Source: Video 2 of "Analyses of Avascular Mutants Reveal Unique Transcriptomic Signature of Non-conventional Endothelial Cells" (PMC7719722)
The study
The authors ask whether the developmental origin of endothelial cells affects how they form. They compare wild-type zebrafish embryos with mutants lacking Etsrp or Npas4l, two transcription factors that drive endothelial differentiation.

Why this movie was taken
To follow the posterior region of living mutant embryos beside wild-type siblings. All carry Tg(kdrl:eGFP), a green reporter used to show endothelial cells; the paper notes that some eGFP+ cells can be endodermal. There are two segments. The one at the start is labelled 18 to 24 hours post-fertilization (hpf), with the etsrp-null embryo above and wild type below, scale bar 500 µm. The one at the end is labelled 20 to 24 hpf, with wild type above and npas4l-null below, scale bar 250 µm. Time therefore restarts between segments; the frame interval is not given. Asterisks are marks added by the authors.

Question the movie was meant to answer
Do kdrl:eGFP+ cells appear in the posterior region of each mutant during this period, and if so when and where, compared with wild type?

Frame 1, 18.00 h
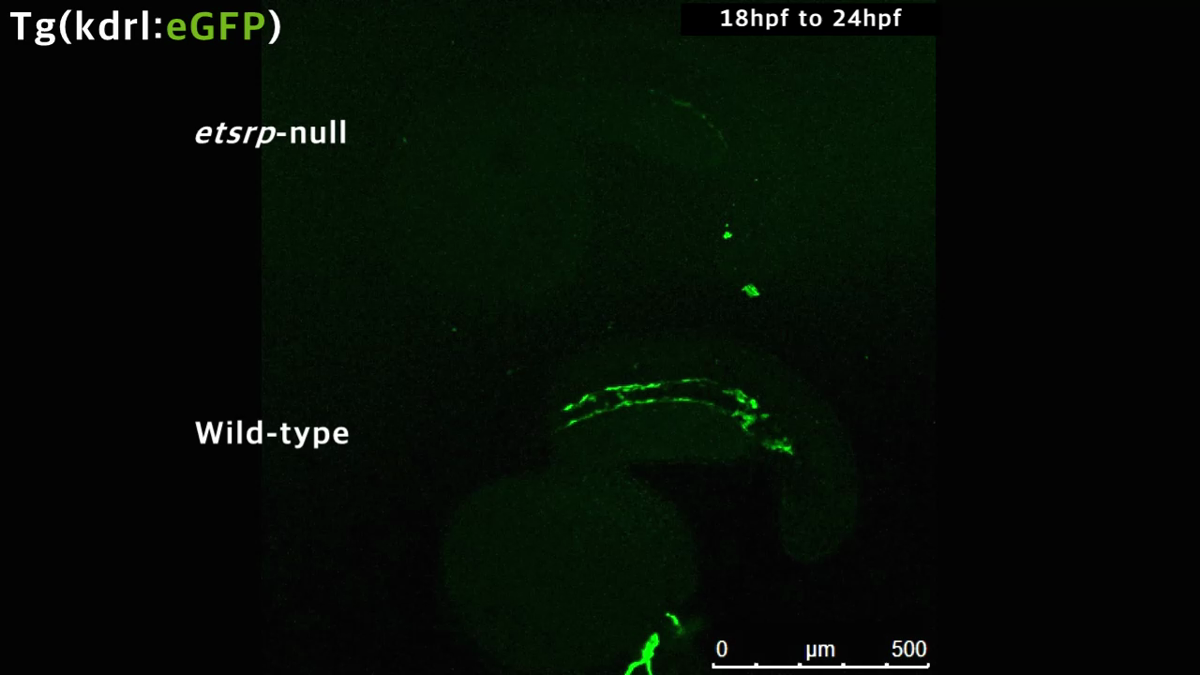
Endothelial cells are assembling the first axial vessels of the zebrafish trunk and tail. From other work, mesodermal precursors enter this fate when Npas4l acts upstream of etsrp (PMC10992995). Etsrp, an ETS factor, then activates endothelial genes including kdrl, and trunk angioblasts from lateral plate mesoderm gather at the midline to build the dorsal aorta and cardinal vein. The tail keeps extending from the tailbud, so its endothelium may have a different origin. Removing each factor in turn tests whether posterior cells can still become endothelial without it.

At 18 hpf the wild-type embryo already has two kdrl:eGFP+ cords along the trunk, probably the forming artery and vein, with cross-links between them. They end posteriorly in looser cell clusters, while the tail tip has no detectable reporter, consistent with differentiation proceeding from trunk to tail.

The etsrp-null embryo lacks comparable cords. It carries only a faint, broken line along the trunk, which could be weakly expressing endothelial precursors or endoderm; the reporter alone cannot tell them apart. Two compact, sharply outlined objects near its tail are far brighter than anything else in this embryo and are probably adhering debris, so they are not evidence for kdrl expression without Etsrp.

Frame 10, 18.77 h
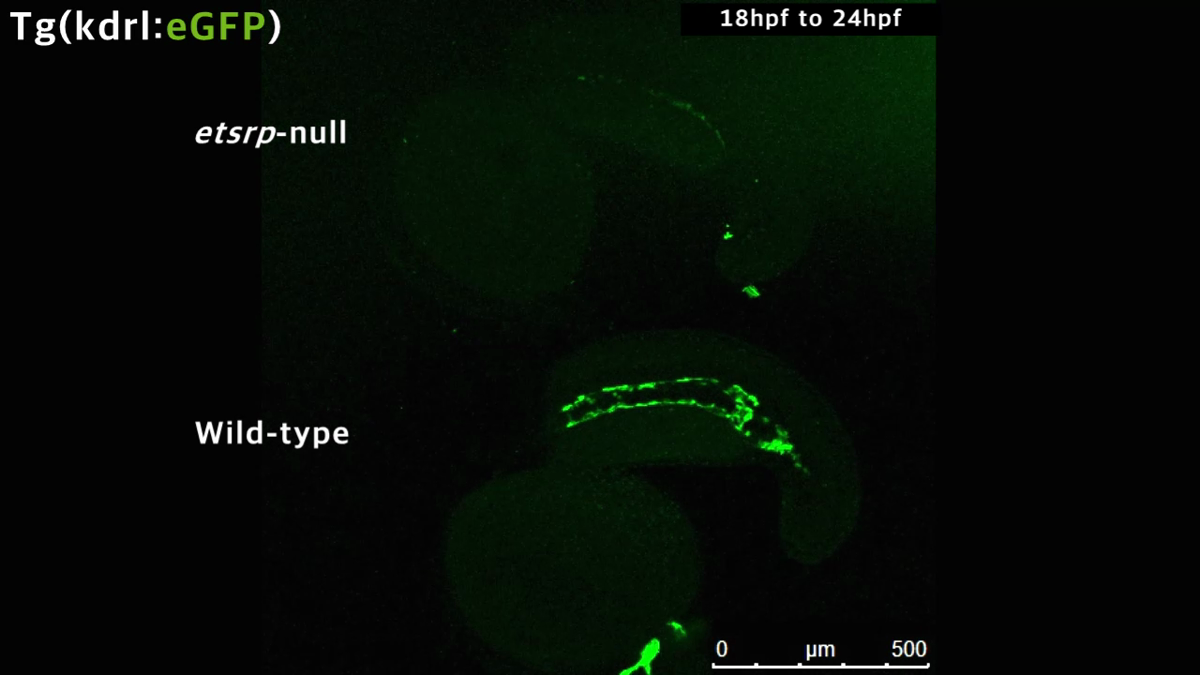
Wild-type endothelial differentiation is advancing from the trunk into the tail. Cells in the posterior clusters brighten and join into a denser mesh, and from about 18.5 h a short trail of kdrl:eGFP+ cells appears some 50 µm beyond the former posterior limit. Precursors there are probably switching on kdrl in place as the tail matures, although some cells could have migrated back from the clusters. Because eGFP must accumulate and fold, commitment probably came earlier. The two trunk cords also brighten while keeping their layout, and the tail tip remains negative.

The etsrp-null trunk makes no such advance. Its broken line gains a little signal, with a few weak spots now detectable farther toward the head, but it is still faint and no cords form. The mutant tail's outline is now discernible, and nothing inside it shows convincing kdrl promoter activity; the two bright objects lie at or just outside its edge and have neither moved nor changed shape, as expected of debris.

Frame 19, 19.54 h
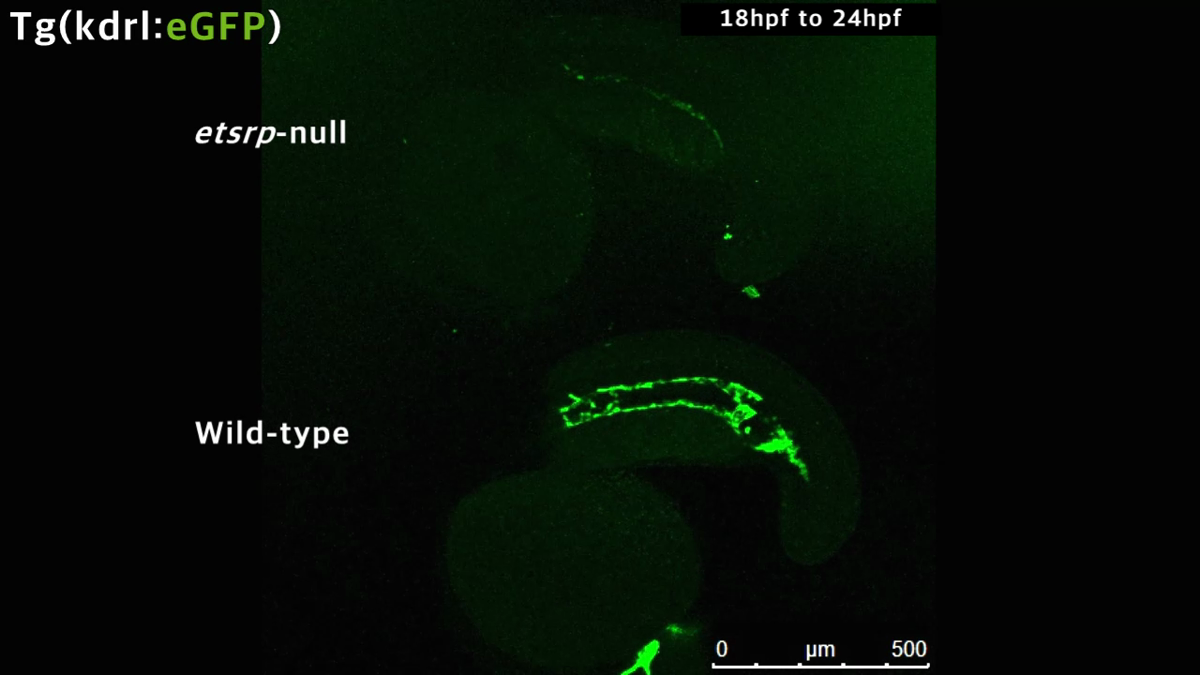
Wild-type posterior endothelium is moving from scattered differentiating cells towards a connected network. The short trail of kdrl:eGFP+ cells brightens steadily, joins the cluster ahead of it and now forms a continuous wedge, while its posterior limit advances only about 20 µm. Most of the gain is therefore filling in and reporter accumulation within an established domain, probably as neighbouring precursors switch on kdrl and make contact; division or short-range migration could also contribute. The tail tip stays negative.

In the etsrp-null embryo, the faint line becomes somewhat brighter and more continuous, and its detectable end extends slightly toward the head. Some cells therefore raise kdrl promoter activity without Etsrp, but they stay in a single thin row, with no paired cords or posterior mesh. That row follows the yolk extension and curves around its posterior end, a position that fits gut endoderm at least as well as stalled vein precursors; the reporter cannot separate them.

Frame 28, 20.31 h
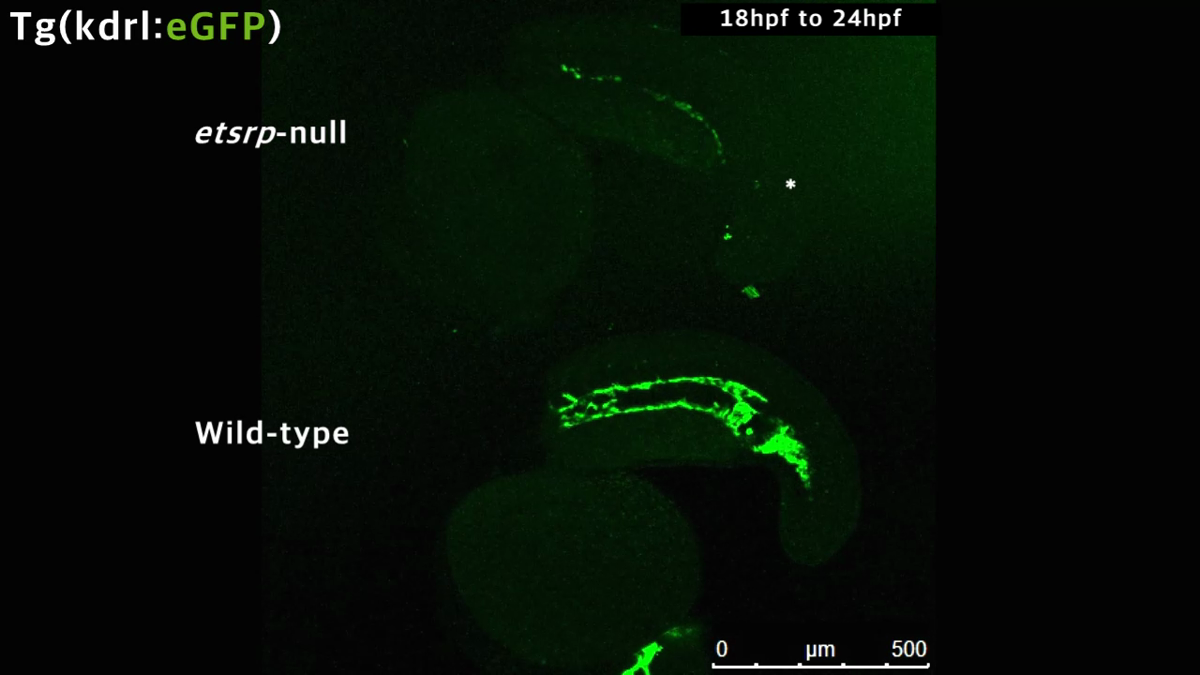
A few cells in the etsrp-null tail now seem to be starting kdrl promoter activity. The authors' asterisk marks a very weak, uneven patch inside the tail, behind the end of the yolk extension and roughly 90 µm beyond the single row; it emerges only from about 20.1 h. A sharp fixed point beside it has been there since 18.00 h without brightening, so that point is probably debris and not an early cell. The patch roughly matches the position of the wild-type posterior mesh, so its cells may be tail endothelial precursors using another activator. The related ETS factor Fli1b is a candidate, since other work finds it partly redundant with Etsrp (PMC12010910). The mutant's anterior row also strengthens by more than half while the debris fades, so its cells are accumulating reporter too.

Wild-type posterior endothelium consolidates: the wedge thickens dorsally as more cells become eGFP-positive, and its own limit barely moves. From about 20.06 h, however, a faint kdrl:eGFP+ cell appears some 50 µm beyond it, separated by unlabelled tissue, which suggests a precursor differentiating in place. The dorsal cord, probably the forming aorta, extends a thin process tailward without clearly joining the wedge, and by 20.1-20.3 h puts out its first tiny dorsal spikes.

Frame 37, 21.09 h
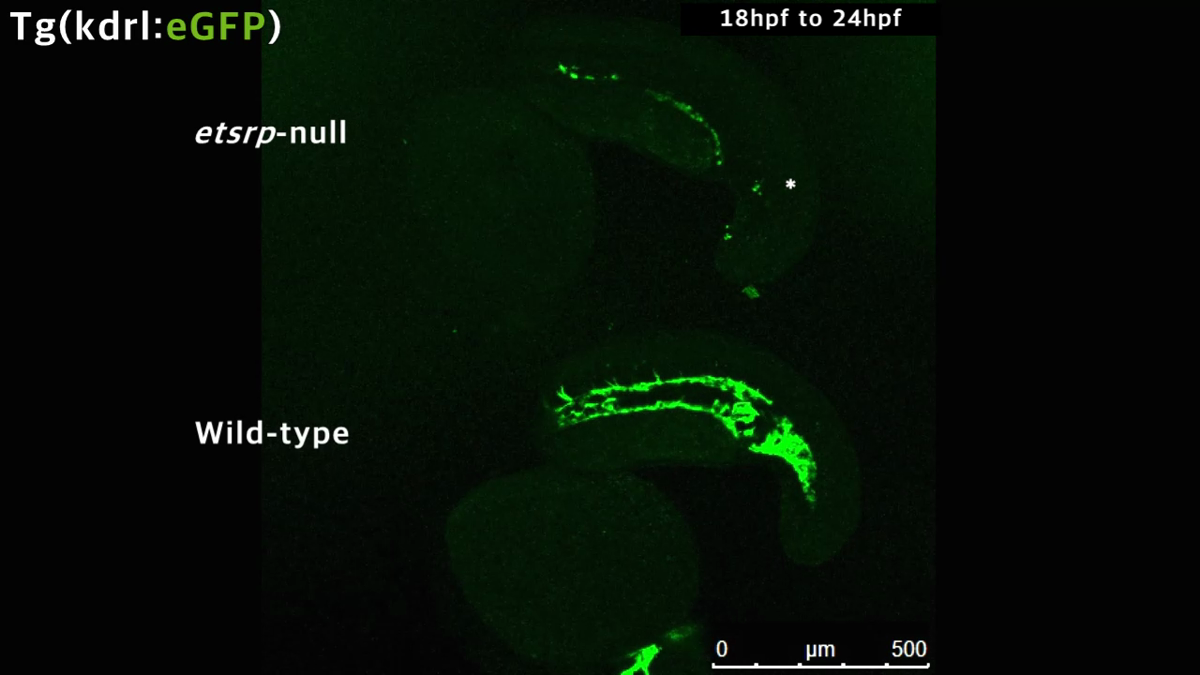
The cells beside the asterisk in the etsrp-null tail are now convincingly raising kdrl promoter activity. Their faint patch brightens many-fold and resolves into a few separate spots spanning roughly 30-40 µm. The anterior row also gains signal, by more than half, while the debris fades, so neither a focus shift nor brighter imaging explains the rise; two separate cell groups are accumulating reporter. The tail group rises far more steeply, which supports recent, Etsrp-independent differentiation there, probably through another activator. The cells remain very few and form no cord or mesh, and the reporter alone still does not prove that they are endothelial.

In the wild type, the isolated cell ahead of the tail wedge brightens where it stands and is joined by the wedge by about 21.1 h, so the posterior limit advances about 40 µm by in-place differentiation followed by contact. The wedge also thickens dorsally. The dorsal cord's sprouting becomes clear: more short, spaced spikes project dorsally, mainly toward the trunk, and lengthen slightly. They are probably early intersegmental sprouts, which other work shows leave the aorta at about 21 hpf (PMC6499541), driven by Vegfa signalling through Kdrl; this supports the cord being the aorta.

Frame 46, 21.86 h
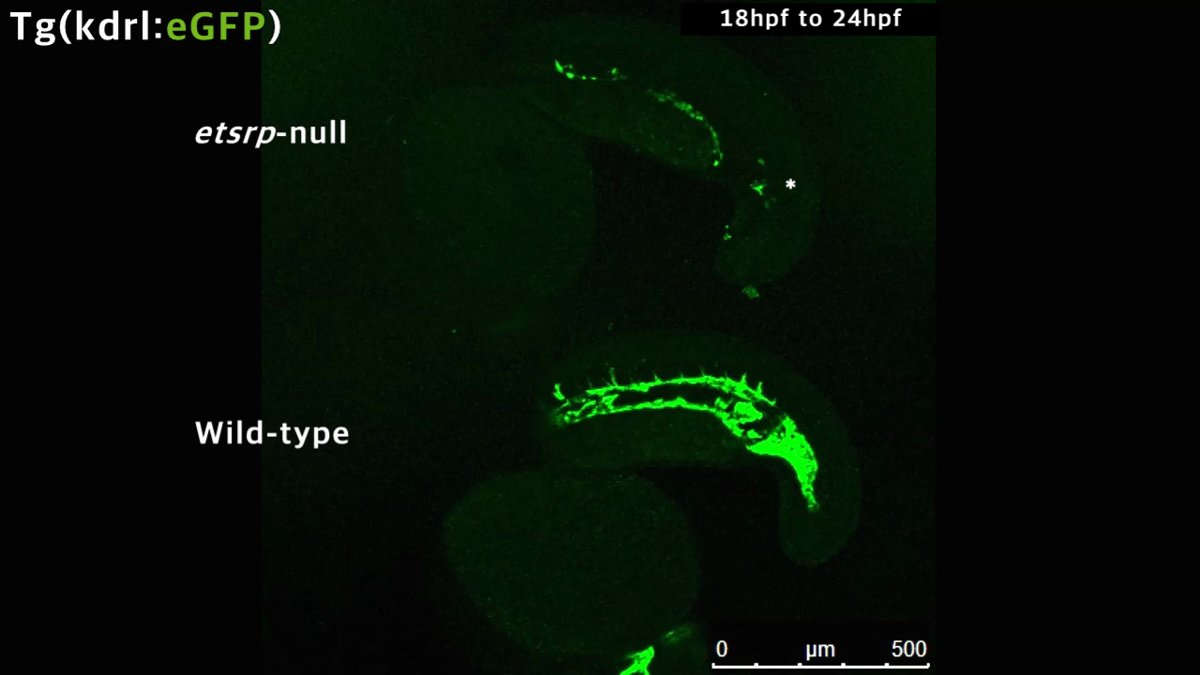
The wild-type aorta is now sprouting segment by segment. Short dorsal spikes become clear along most of the dorsal cord, reaching its tailward end by about 21.4 h; most are roughly 20-40 µm long, the longest nearer the trunk. They are spaced about 50 µm apart, close to one somite, which supports their identity as intersegmental sprouts. In other work, Semaphorin signals from the somites act through PlexinD1 to shape this pattern (PMC6499541), with sprouts leaving just beside somite boundaries. The tail wedge fills into a nearly solid mass while its posterior limit advances only 10-20 µm, so eGFP accumulation and recruitment within the domain again dominate. Its trunkward edge also narrows the gap to the cell cluster at the end of the trunk cords and makes a first thin contact.

In the etsrp-null tail, more cells are raising kdrl promoter activity. The spot beside the asterisk brightens and takes on an angular, branched outline, suggesting a cell extending processes or touching neighbours. Faint new spots appear on its trunkward and tailward sides, widening the group to about 100 µm. This scattered onset favours local, Etsrp-independent differentiation, but the cells still form no vessel.

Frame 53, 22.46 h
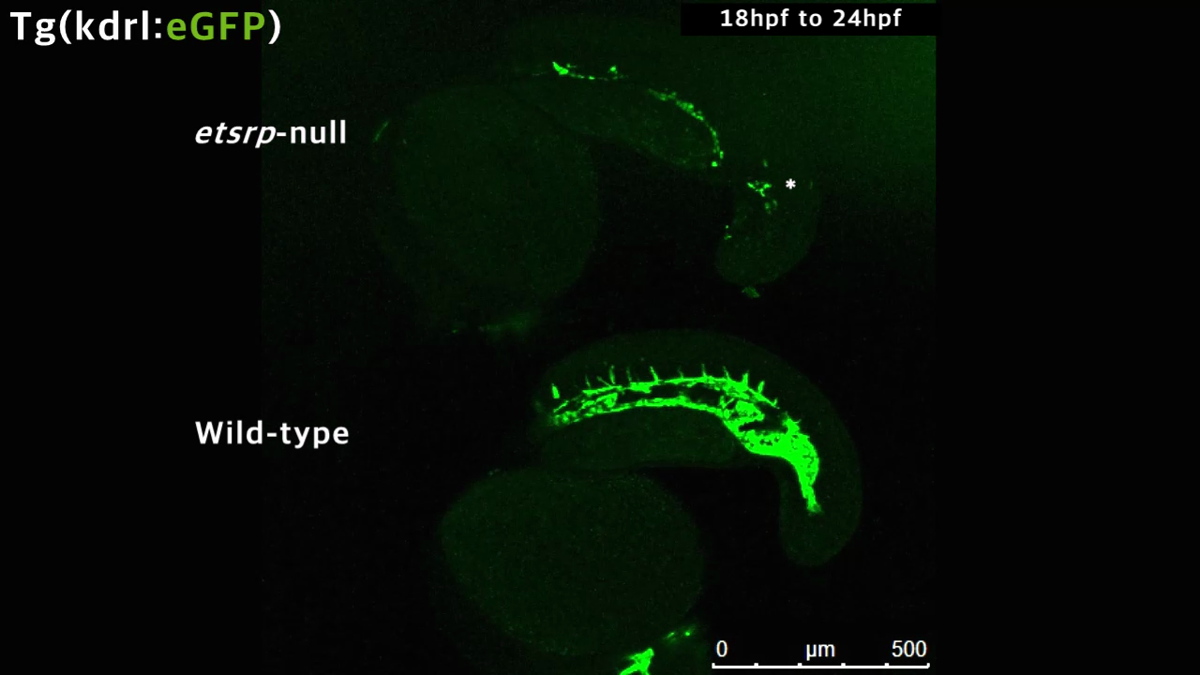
In the wild type, tail and trunk endothelium are becoming one network. Cells fill the ventral gap between the tail wedge and the cluster at the end of the trunk cords, so the first thin contact widens into a broad, perforated bridge by about 22.3 h, probably linking the tail plexus to the forming vein. The wedge's posterior limit hardly advances, so assembly now outpaces tailward differentiation. Intersegmental sprouts keep elongating dorsally, many now reaching about 30-45 µm, probably as endothelial cells migrate out of the aorta.

In the etsrp-null tail, the late-differentiating cells raise kdrl promoter activity further and begin to cluster. The main spot beside the asterisk becomes several angular, closely spaced pieces, and fainter cells on its tailward side brighten until they form a short, broken chain with it. The group still spans only about 100-120 µm, so the gain comes mainly within that small domain. Neighbouring cells are probably extending processes or making contact, though division could also add pieces. The anterior row brightens more modestly, by about a quarter, and remains separate, which argues against these cells having spread from it. No continuous vessel forms, in contrast to the joining seen in the wild type.

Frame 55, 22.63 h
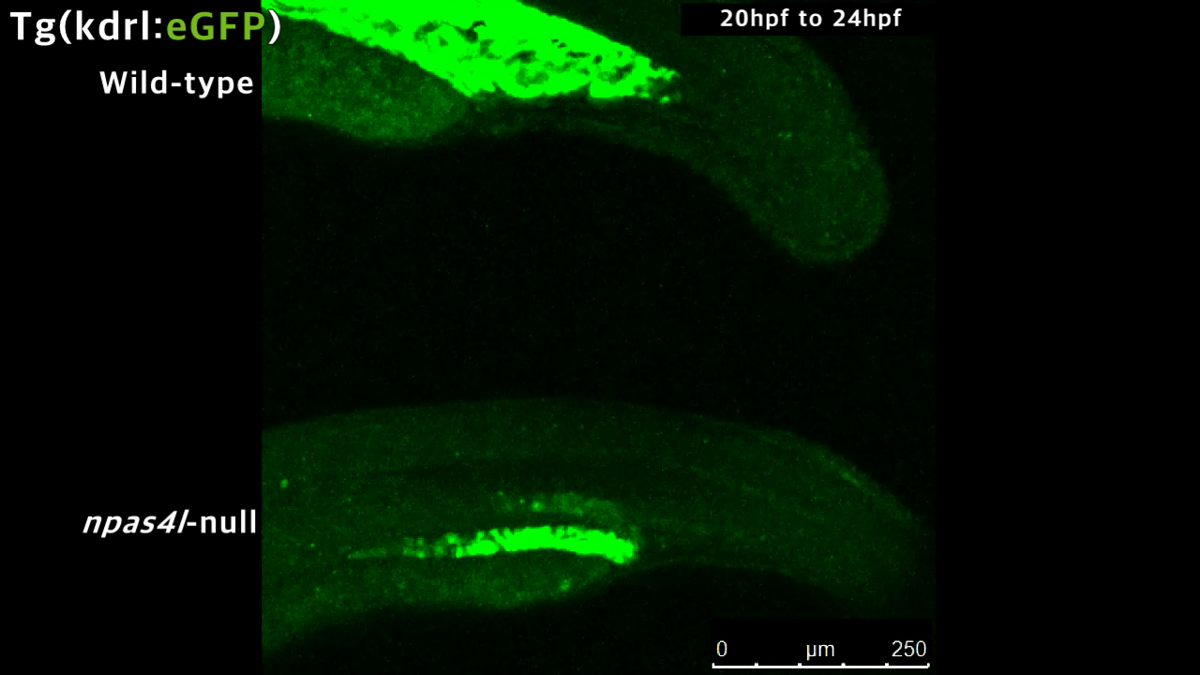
The comparison now moves to embryos lacking Npas4l, and time restarts near 20 hpf. The abrupt dimming of both etsrp siblings just before the switch affects whole embryos at once, so it is an imaging loss, not reporter shutdown.

Without Npas4l, which acts upstream of etsrp, posterior mesoderm shows no obvious endothelial differentiation yet: the tail behind the yolk extension has no clear kdrl:eGFP+ cells. The wild-type sibling already has a dense mesh extending roughly 250 µm beyond its yolk extension, with a negative tail tip.

The mutant does carry a strong kdrl:eGFP+ band directly above the yolk extension, stopping at its posterior end. Its closely packed, palisade-like texture suggests an epithelium, probably gut endoderm, and its position strengthens that reading of the etsrp-null row. A fainter patch about 40 µm dorsal to it could be residual vascular precursors or more endoderm. Onset of signal in the empty tail would be the informative change.

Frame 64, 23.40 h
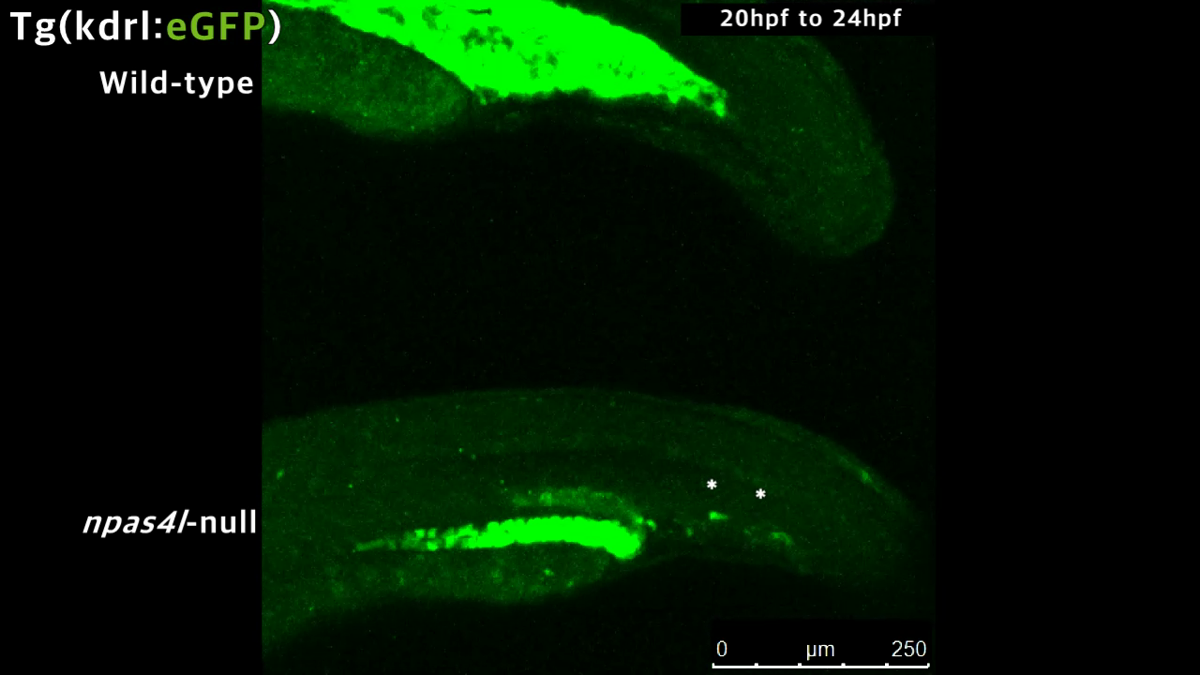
Cells in the npas4l-null tail are now switching on kdrl, so part of the posterior mesoderm can probably start an endothelial programme without Npas4l. Below the first asterisk a faint patch is distinct by about 22.9 h, a second group emerges further tailward from about 23.1 h, and both sharpen into small angular spots. They lie roughly 65-95 and 135-170 µm beyond the bright band, within the stretch occupied by the wild-type mesh. A few spots also appear between band and groups, so some spread from the band is possible. However, the distant cells brighten in place with no visible stream reaching them, which favours local onset. Another input could activate etsrp or a related ETS factor there; the reporter cannot tell which, nor prove endothelial identity. The cells form no vessel. The row dorsal to the presumed gut band more than doubles in signal over the same period, so it too is actively accumulating reporter.

The wild-type mesh fills its gaps and extends about 50 µm tailward. A weakly positive cell appears just ahead of it, brightens and becomes connected, directly supporting in-place differentiation followed by joining.

